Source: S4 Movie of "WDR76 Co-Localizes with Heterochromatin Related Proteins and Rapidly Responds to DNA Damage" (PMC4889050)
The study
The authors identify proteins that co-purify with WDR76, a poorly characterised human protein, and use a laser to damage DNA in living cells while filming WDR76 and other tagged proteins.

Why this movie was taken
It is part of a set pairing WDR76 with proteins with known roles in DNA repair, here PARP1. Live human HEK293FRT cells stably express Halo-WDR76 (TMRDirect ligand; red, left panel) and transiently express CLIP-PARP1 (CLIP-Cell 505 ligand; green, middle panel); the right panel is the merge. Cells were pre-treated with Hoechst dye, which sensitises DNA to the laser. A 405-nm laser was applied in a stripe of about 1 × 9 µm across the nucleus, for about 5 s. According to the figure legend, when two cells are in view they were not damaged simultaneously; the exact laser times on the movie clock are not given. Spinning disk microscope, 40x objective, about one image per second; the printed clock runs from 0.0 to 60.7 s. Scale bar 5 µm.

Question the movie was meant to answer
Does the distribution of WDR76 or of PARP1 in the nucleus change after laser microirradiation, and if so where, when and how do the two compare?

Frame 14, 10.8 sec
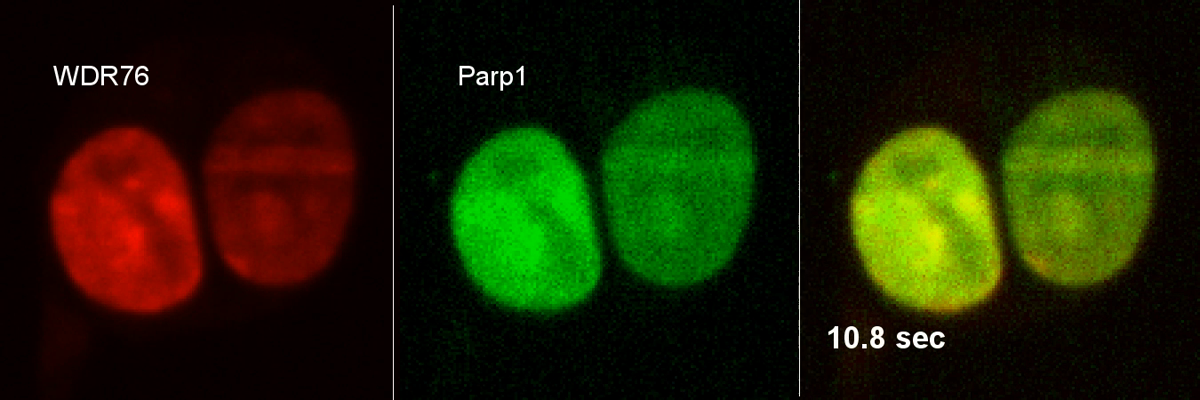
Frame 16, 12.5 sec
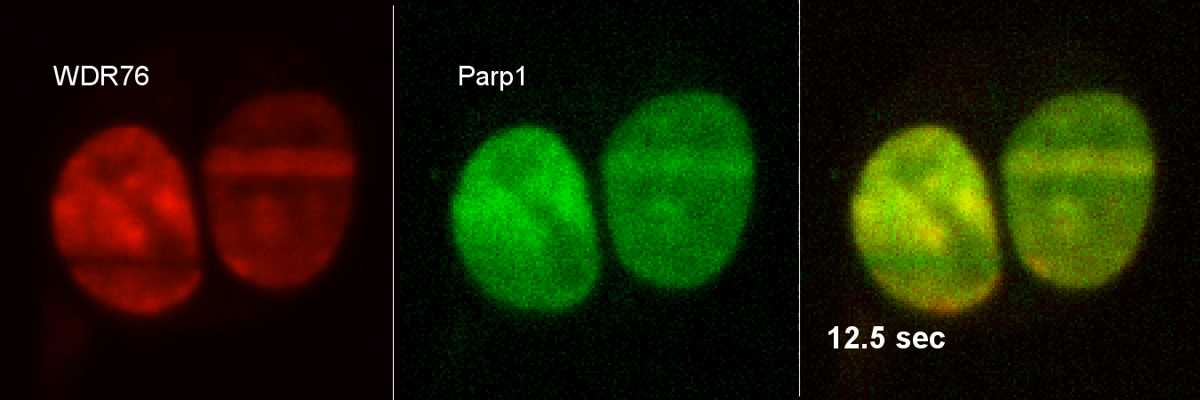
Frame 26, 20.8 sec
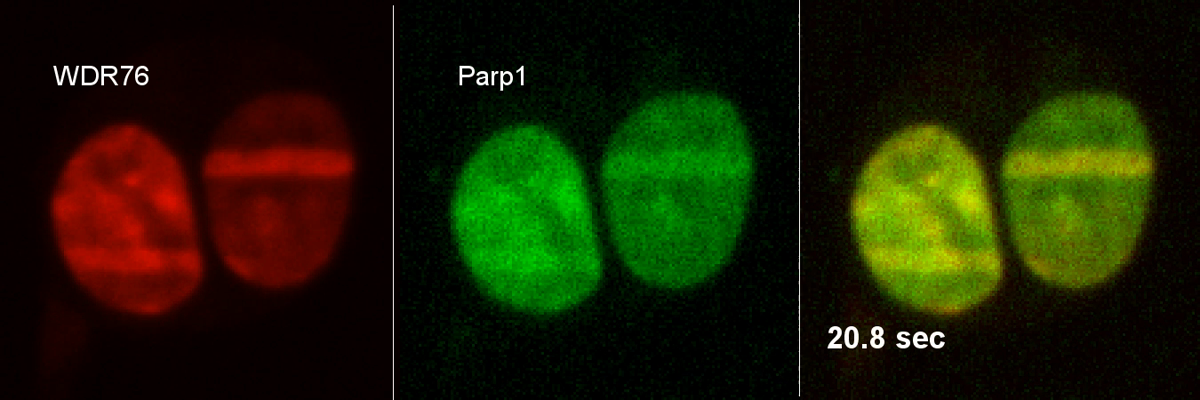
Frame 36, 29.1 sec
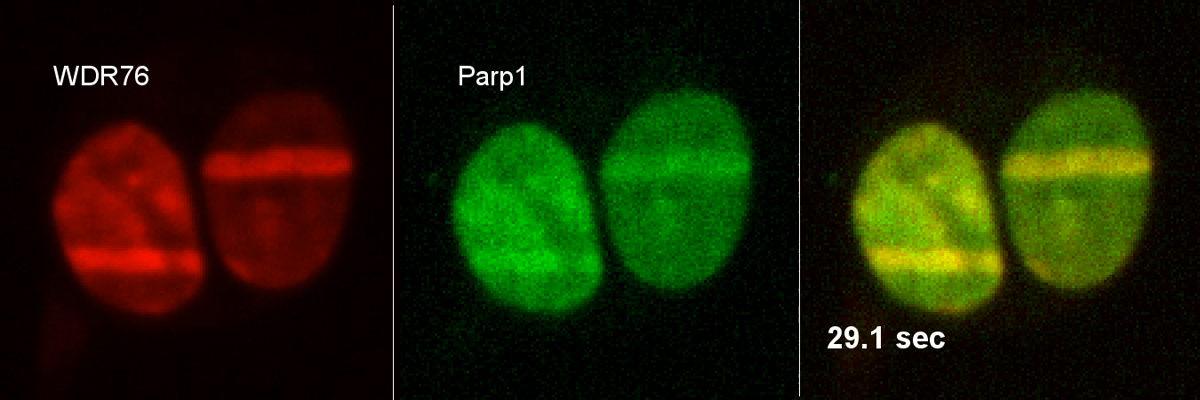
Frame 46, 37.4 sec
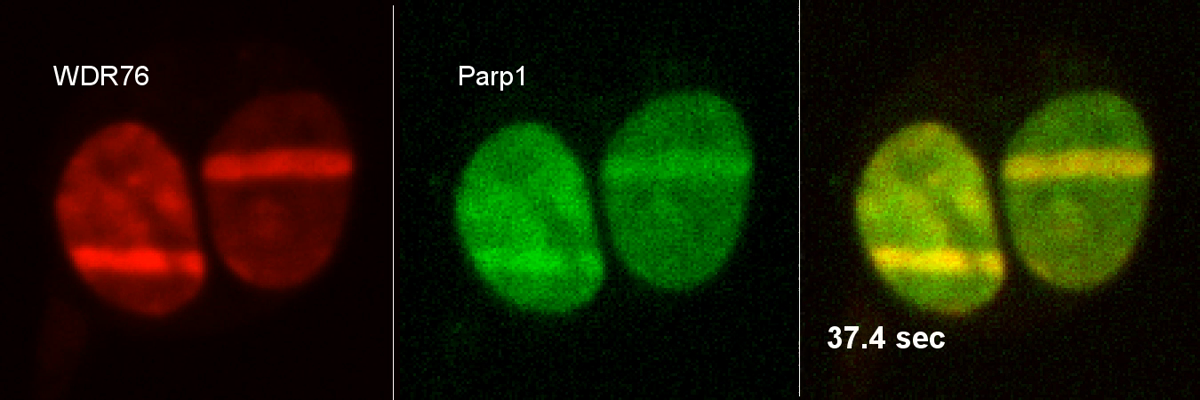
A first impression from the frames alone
WDR76 keeps building long after the PARP1 stripe has levelled, so WDR76 does not simply follow the amount of PARP1. Seen in frames: the PARP1 stripe changes little after about 12-16 s and holds its level to 60.7 s. WDR76 on the same track keeps rising from a faint band to about three times its surroundings, nearing a plateau only after about 50 s. The notes stress shared retention, but the accumulation phases look uncoupled. Inference: if WDR76 bound PARP1 one-to-one, the curves should run parallel. WDR76 may instead read something that grows while PARP1 exchanges, such as poly(ADP-ribose), relaxed chromatin or a later partner. It could also be limited by slow release from other sites. The main caveat is that a large unbound PARP1 pool or background compresses PARP1 contrast and could hide a continuing gain.

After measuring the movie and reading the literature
PARP1 stripe probably keeps growing alongside WDR76
After a laser damages DNA, WDR76 builds up more strongly than the repair protein PARP1, but in both nuclei filmed PARP1 also appears to keep building rather than stopping early, and the source paper already plots the two curves and shows that a PARP inhibitor leaves WDR76 unchanged.

Laser damage draws WDR76 and PARP1 onto the same track. The reader saw PARP1 stop at 12-16 s while WDR76 climbed on, and inferred that WDR76 reads something other than PARP1.

The weak point first. Whether PARP1 truly keeps rising depends on how little red light leaks into the green channel, and this movie has no clean control. If the leak were about 0.2 or more, PARP1 in the right nucleus would indeed level near 12 s (arithmetic on). A faint object gives a ratio near 0.3, which may be real label. Alternating excitation and near-background green in red-only cells of the XRCC5 movie make a large leak unlikely but do not exclude it.

WDR76's long rise is real in 2 of 2 nuclei; in the right it goes from 1.6 to 3.0 times its surroundings. PARP1's levelling is not supported in either nucleus as displayed: its raw stripe brightness is nearly flat, but the nucleus around it dims, and the right ratio climbs from 1.32 to 1.55, mostly before about 35 s. Scaled to their finals, PARP1 leads in the right nucleus only; the left curves nearly coincide, with WDR76 clipped there. Uncoupling therefore stands at 1 of 2.

The printed clock seems to omit pauses. Both cells' stripes jump together at frames 26 and 31, and the right jumps at 16 when the left is hit; each step equals about 5 s of growth (the pause is inferred). One jump produces the bend near 12 s.

That WDR76 need not track PARP1 activity is better shown in the paper. Fig 3B plots both curves, and S4 Fig finds a PARP inhibitor changes neither amount nor kinetics of WDR76 while blocking Alc1. This goes against poly(ADP-ribose) as the signal. It does not test binding to PARP1 protein. One-to-one binding would not demand parallel curves if the pools differ in size.

The late WDR76 gain is redistribution: total signal is constant while nucleoplasm empties, most beside the track. Slow supply would suffice but was not modelled. PARP1 at 405-nm damage is reported elsewhere to peak near one minute (PMC7515702), consistent with a stripe still rising here.

A lead remains: WDR76 is slower in these 2 PARP1-overexpressing nuclei than in 6 of 6 cells measured elsewhere. With one movie and uncontrolled dose, it is weak.

Verdict: WDR76 rise confirmed; PARP1 levelling not confirmed, subject to bleed-through; the comparison and the inhibitor test are already in the source paper.

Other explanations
1. True uncoupling, PARP1 level while WDR76 builds (the reader's form): 15%. For: PARP1 leads in 1 of 2 nuclei; raw brightness nearly flat; holds if bleed-through is 0.2 or more. Against: ratio rises in 2 of 2.
2. Red bleed-through makes the late PARP1 rise (the measurement side of rival 1): about 10%. For: faint object ratio about 0.3. Against: alternating excitation; S2 red-only cells, about 45 red units above background, show green 2-8 where background is 0-10, though under another display scale; in the unclipped right nucleus the green/red gain ratio is not constant, about 0.26 for frames 16-36 and 0.15 for 36-74 (arithmetic on).
3. WDR76 reads poly(ADP-ribose): under 5%. Against: S4 Fig, with Alc1 as positive control. Limit: R110 dye and much weaker recruitment (about 1.19).
4. WDR76 follows PARP1 protein one-to-one: about 5%. For: near-parallel left curves, not excluded by the inhibitor. Against: right nucleus. Parallel curves are not required if pools differ in size.
5. Clock gaps and 405-nm bleaching: gaps distort the curve shapes (about 5 s each, inferred) but act on both proteins; unequal bleaching and refilling can explain part of the early lead of PARP1.

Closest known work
Nearest: PMC4889050 (opened; source): same movie, both curves plotted, inhibitor tested. Left as new: only the scaled comparison and the clock gaps, both minor.
PMC7515702 (opened passages): GFP-PARP1 at 405-nm damage peaks near 1 min and exchanges in seconds, so a rising PARP1 stripe here is expected; unsensitised spot damage in other cells, no WDR76 in passages read.
PMC6284507 (opened passages): two-colour recruitment order for PARP1, ALC1, PARG, PCNA; same kind of comparison, WDR76 not listed.
PMC6135609 (opened passages): PARP1 accumulation over 1-5 min modelled as diffusion; no WDR76 in passages read.
PMC4389229 (opened passages): WDR76 foci under replication stress; no laser kinetics found.
PMC8568969 (abstract only): SPINDOC dynamics follow PARP1.

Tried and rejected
Six stripe normalisations: only raw brightness makes PARP1 look nearly level. Clipping: absent in right, real in left WDR76. Display nonlinearity: unlikely for red (total conserved); untested for green, whose total falls about 10% (2.40 to 2.16 million). Bleed-through: not excluded; see details. Drift: stripe tracked with a tilted line. Adding 5 s at four gaps: right WDR76 t50 23 and t90 63 s, PARP1 9 and 52 s, so PARP1's lead remains; left 17 and 47 against 13 and 47 s. Illustrative only. S6 top cell and S3 half-time unreliable (clipping, edge, pre-laser start) and left out of the timing counts. S1 third cell not measured; CBX3 and CBX5 movies not opened.

